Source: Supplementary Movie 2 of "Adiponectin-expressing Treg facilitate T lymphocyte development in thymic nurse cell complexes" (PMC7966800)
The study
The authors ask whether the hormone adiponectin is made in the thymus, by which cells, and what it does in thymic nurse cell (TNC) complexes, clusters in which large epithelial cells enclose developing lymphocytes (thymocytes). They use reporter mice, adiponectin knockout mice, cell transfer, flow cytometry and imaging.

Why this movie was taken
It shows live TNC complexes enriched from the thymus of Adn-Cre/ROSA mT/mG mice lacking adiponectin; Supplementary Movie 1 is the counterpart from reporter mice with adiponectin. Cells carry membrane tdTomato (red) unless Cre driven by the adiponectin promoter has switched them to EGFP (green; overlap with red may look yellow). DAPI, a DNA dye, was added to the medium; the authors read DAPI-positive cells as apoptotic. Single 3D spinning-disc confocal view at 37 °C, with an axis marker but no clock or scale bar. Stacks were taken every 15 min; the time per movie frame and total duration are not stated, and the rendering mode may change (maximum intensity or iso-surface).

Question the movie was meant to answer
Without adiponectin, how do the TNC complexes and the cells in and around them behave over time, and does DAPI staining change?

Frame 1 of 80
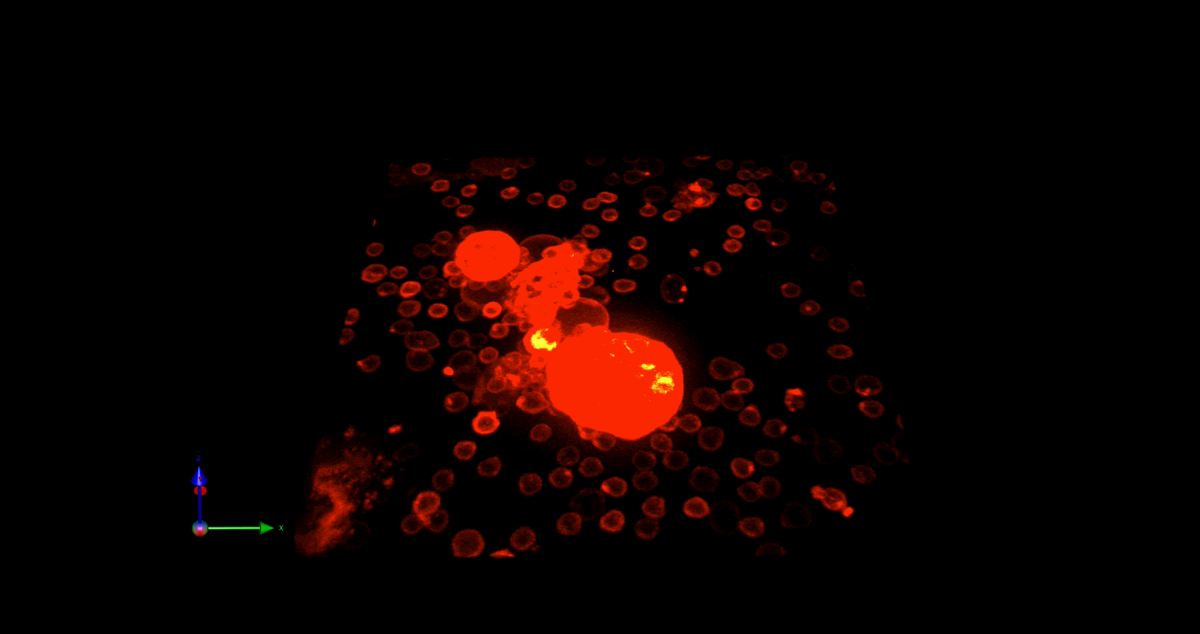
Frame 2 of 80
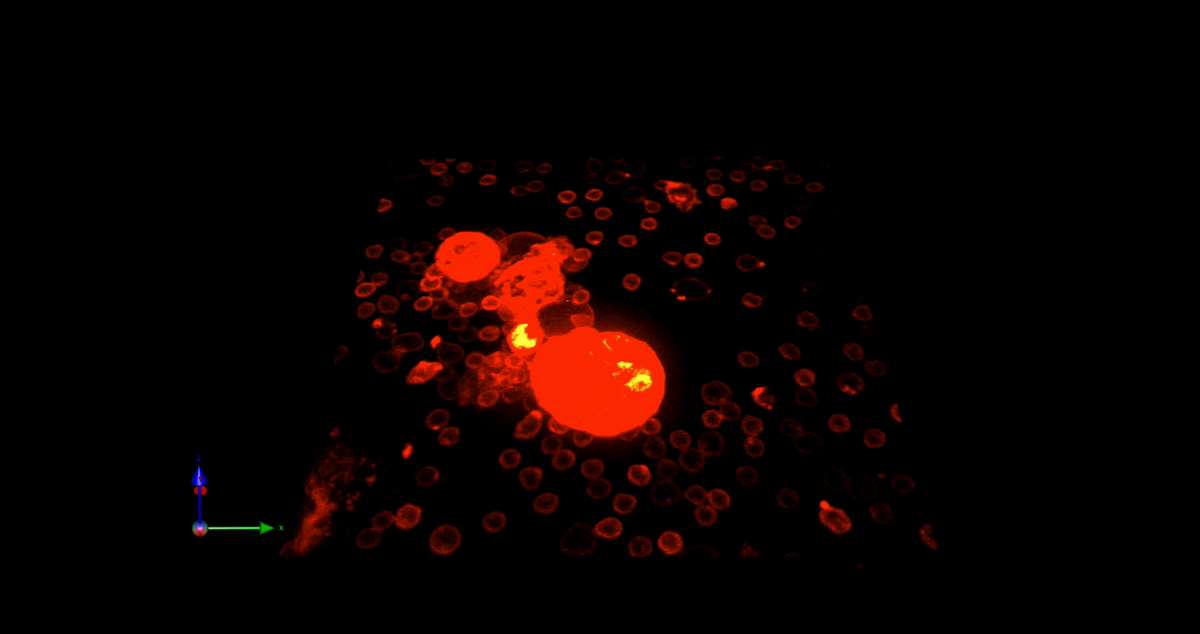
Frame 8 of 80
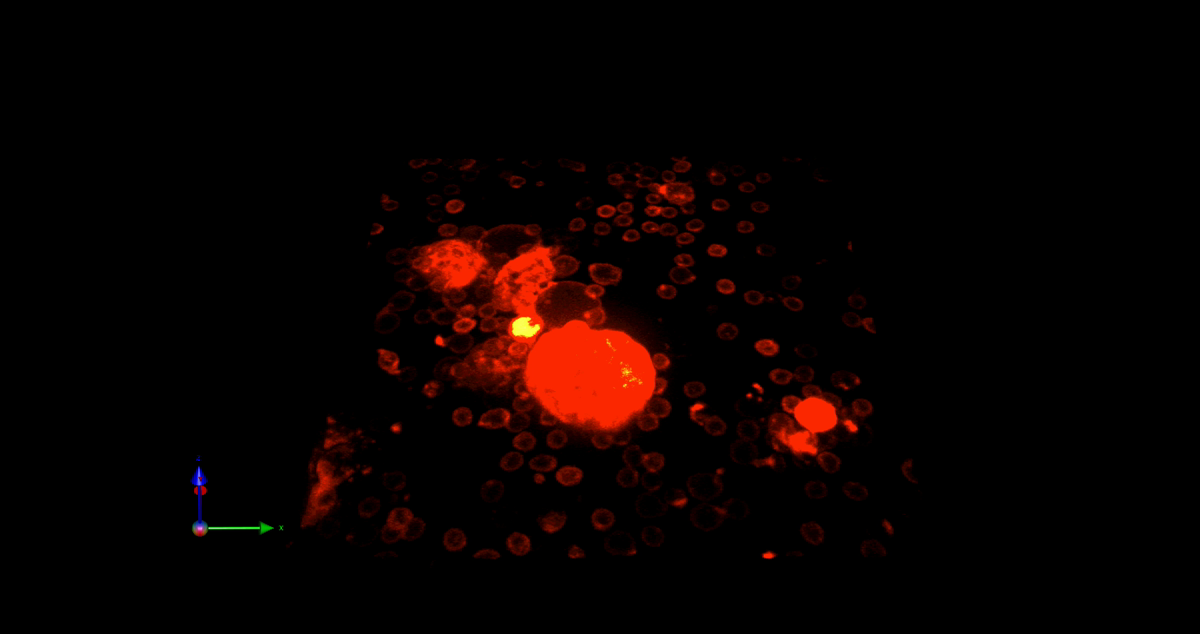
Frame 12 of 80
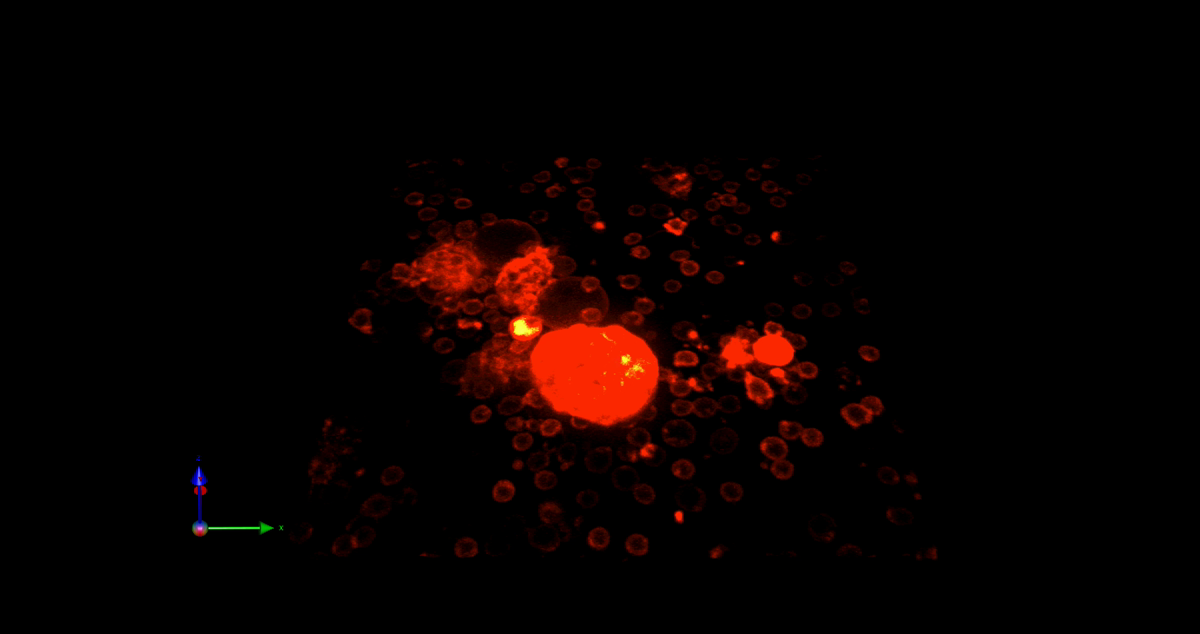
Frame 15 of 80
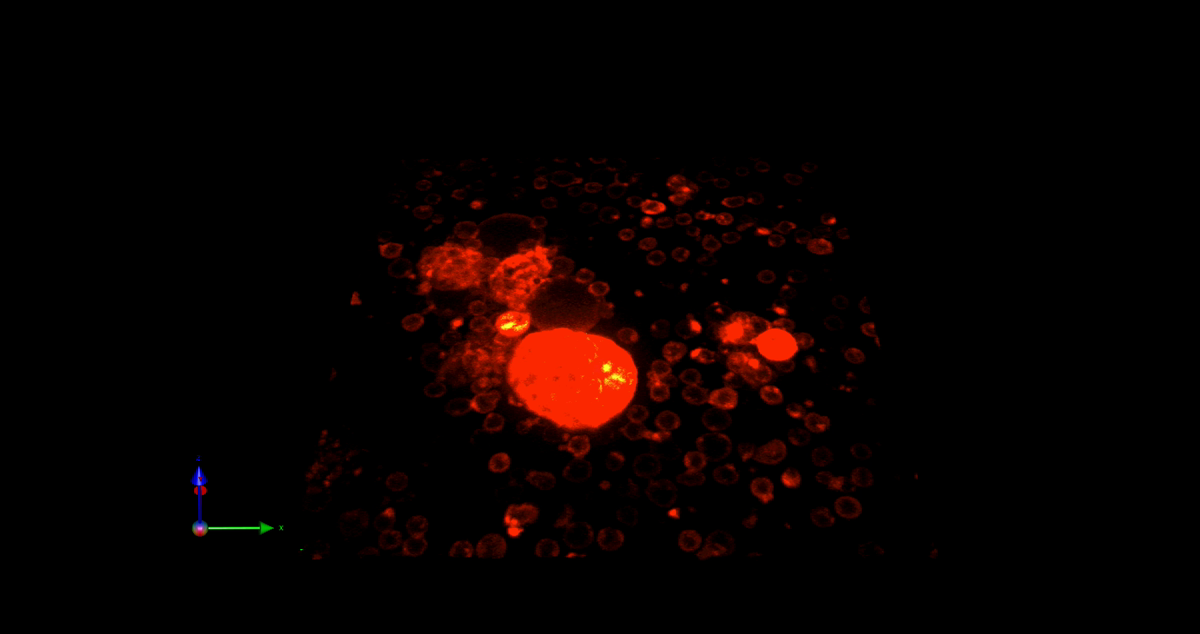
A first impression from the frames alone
Marked structural decline without sustained DAPI entry. The smaller rounded body goes from solid to a faint net, the large complex contracts and becomes pitted and lumpy, and small fragments collect around the irregular region. DAPI nevertheless shows only isolated specks far smaller than nuclei. According to my notes, stained nuclei fill the large complex of the adiponectin-positive counterpart. Remodelling and membrane permeabilisation therefore appear uncoupled here. This could mean resistance to death without adiponectin, death stages that still exclude dye, anucleate remnants, or different detection settings. The movie contains no DAPI-positive cell to serve as an internal control.

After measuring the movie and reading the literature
Knockout thymus clusters shrink but take no DAPI
In the one adiponectin-knockout movie, two cell bodies shrink or become net-like while no lasting DAPI stain appears in them or in the loose cells around them, and the movie cannot show whether this means less death or simply undetected dye.

What cannot be tested comes first: no raw blue channel, exposure values, permeabilised end point or replicate knockout complex is available, so the cause of the missing DAPI stays open.

What is seen is solid but narrow: two bodies in one movie. The smaller round body turns from solid to net within about ten frames (2,876 saturated pixels to 574), and the large complex shrinks from about 118 to 91 pixels in diameter and becomes pitted. The claimed build-up of fragments is not supported: 36 to 61 particles with no clean trend. In 80 frames only 12 blue specks appear, none repeated in place, much like noise.

The measurement works on the control. Movie 1 gives blue objects in 65 of 69 frames, and its complex fills with stained nuclei. Its blue pasted into the knockout frames is recovered at a quarter strength but mostly lost at a tenth, so a signal ten times dimmer could be missed.

I then counted the loose cells again, because a first split used a misplaced outline. In the last control frame 61 blue peaks lie outside the complex, beside 149 red ones. In the last knockout frame there are none beside 88, and only 10 blue peaks against 10,692 repeated sightings over the whole movie. Loose thymocytes usually die in culture (PMC2276094), so total absence points to undetected dye. One result weakens that: 42 of the 61 lie within 60 pixels of the control complex and only 2 beyond 150 pixels. Distant loose cells rarely stain even there. I therefore give undetected dye about 50%, and a real lack of permeable cells in this preparation about 40%. Loose cells look crescent-like by eye, but my scoring failed to detect this, so dying among them is unmeasured.

The reader's uncoupling of remodelling from permeabilisation cannot be judged. The large knockout complex in fact keeps its red signal (mean 250 to 238) while the control complex loses about half (231 to 124). If dye was detectable, less death is enough to explain the movie.

The nearest paper is the source itself, which already says DAPI-positive cells were 'significantly less', without a count in the passages read. Figures 2, 4, 8 and 9 contain no live DAPI plot, and the PI gate of Fig. 8c is applied after permeabilisation. What is left as new is a measured shrinkage and a caution: without a positive DAPI control, this movie alone cannot carry a claim about apoptosis.

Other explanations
1. Truly fewer dye-permeable cells in this knockout preparation, about 40%. For: large complex keeps near-saturated red (mean 250 to 238) while Movie 1's falls 231 to 124 as DAPI rises; loose DAPI cells in Movie 1 cluster round its dying complex; authors' text agrees. Against: total absence, also in the collapsed smaller body; 1 complex per genotype; batch, size and health uncontrolled. It need not be due to adiponectin.
2. Early or dye-excluding death stages, about 30% as a contributor (overlaps others). For: by eye, uneven crescents and fragments appear. Against: my crescent measure did not detect a change (1-3 of 87-193 cells in all seven frames tested, and 0-3 in Movie 1). It also missed crescents visible by eye, so it is uninformative, and loose-cell dying is unmeasured.
3. Smaller body is an anucleate or epithelial remnant, about 20% for that body; untested.
4. Bleaching, blur or focus: unlikely as sole cause of the net (about 10%), since nearby red stays bright; may contribute to lost thresholded area.
5. Blue hidden by saturated red: under 5%; Movie 1 shows blue through red.

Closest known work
Nearest: PMC7966800 (source, opened): same movie and same DAPI difference. Left as new: only the measurements of shrinkage and of the absence of lasting DAPI in loose cells, and the missing positive control. PMC2276094 (opened): rat TNC line; about 70% (6 h) and 60% (24 h) of internalised thymocytes apoptotic, above thymocytes alone; fixed morphology/TUNEL, no adiponectin. PMC2276008, PMC3660248, PMC6525199: openings seen only, not opened; thymocyte death or live imaging of selection. Searches on adiponectin and thymocyte/T-cell apoptosis gave only the source as a direct match.

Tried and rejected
Hidden faint DAPI: blue excess in the complex rises 0.11 to 0.84 grey levels; small, and by eye sits on the yellow cell, read as colour bleed, but a weak real signal is not excluded. Spot at (569,325), frames 44-54: yellow, not blue. Specks as dying cells: none persists. Fragment build-up: no clean trend. Crescent scoring of loose cells: failed to detect the crescents seen by eye, no result. Earlier inside/outside DAPI split of Movie 1: off-centre ellipse, replaced by a check. Fig. 8c PI as live dye entry: rejected. Splices: no large frame-to-frame jump.

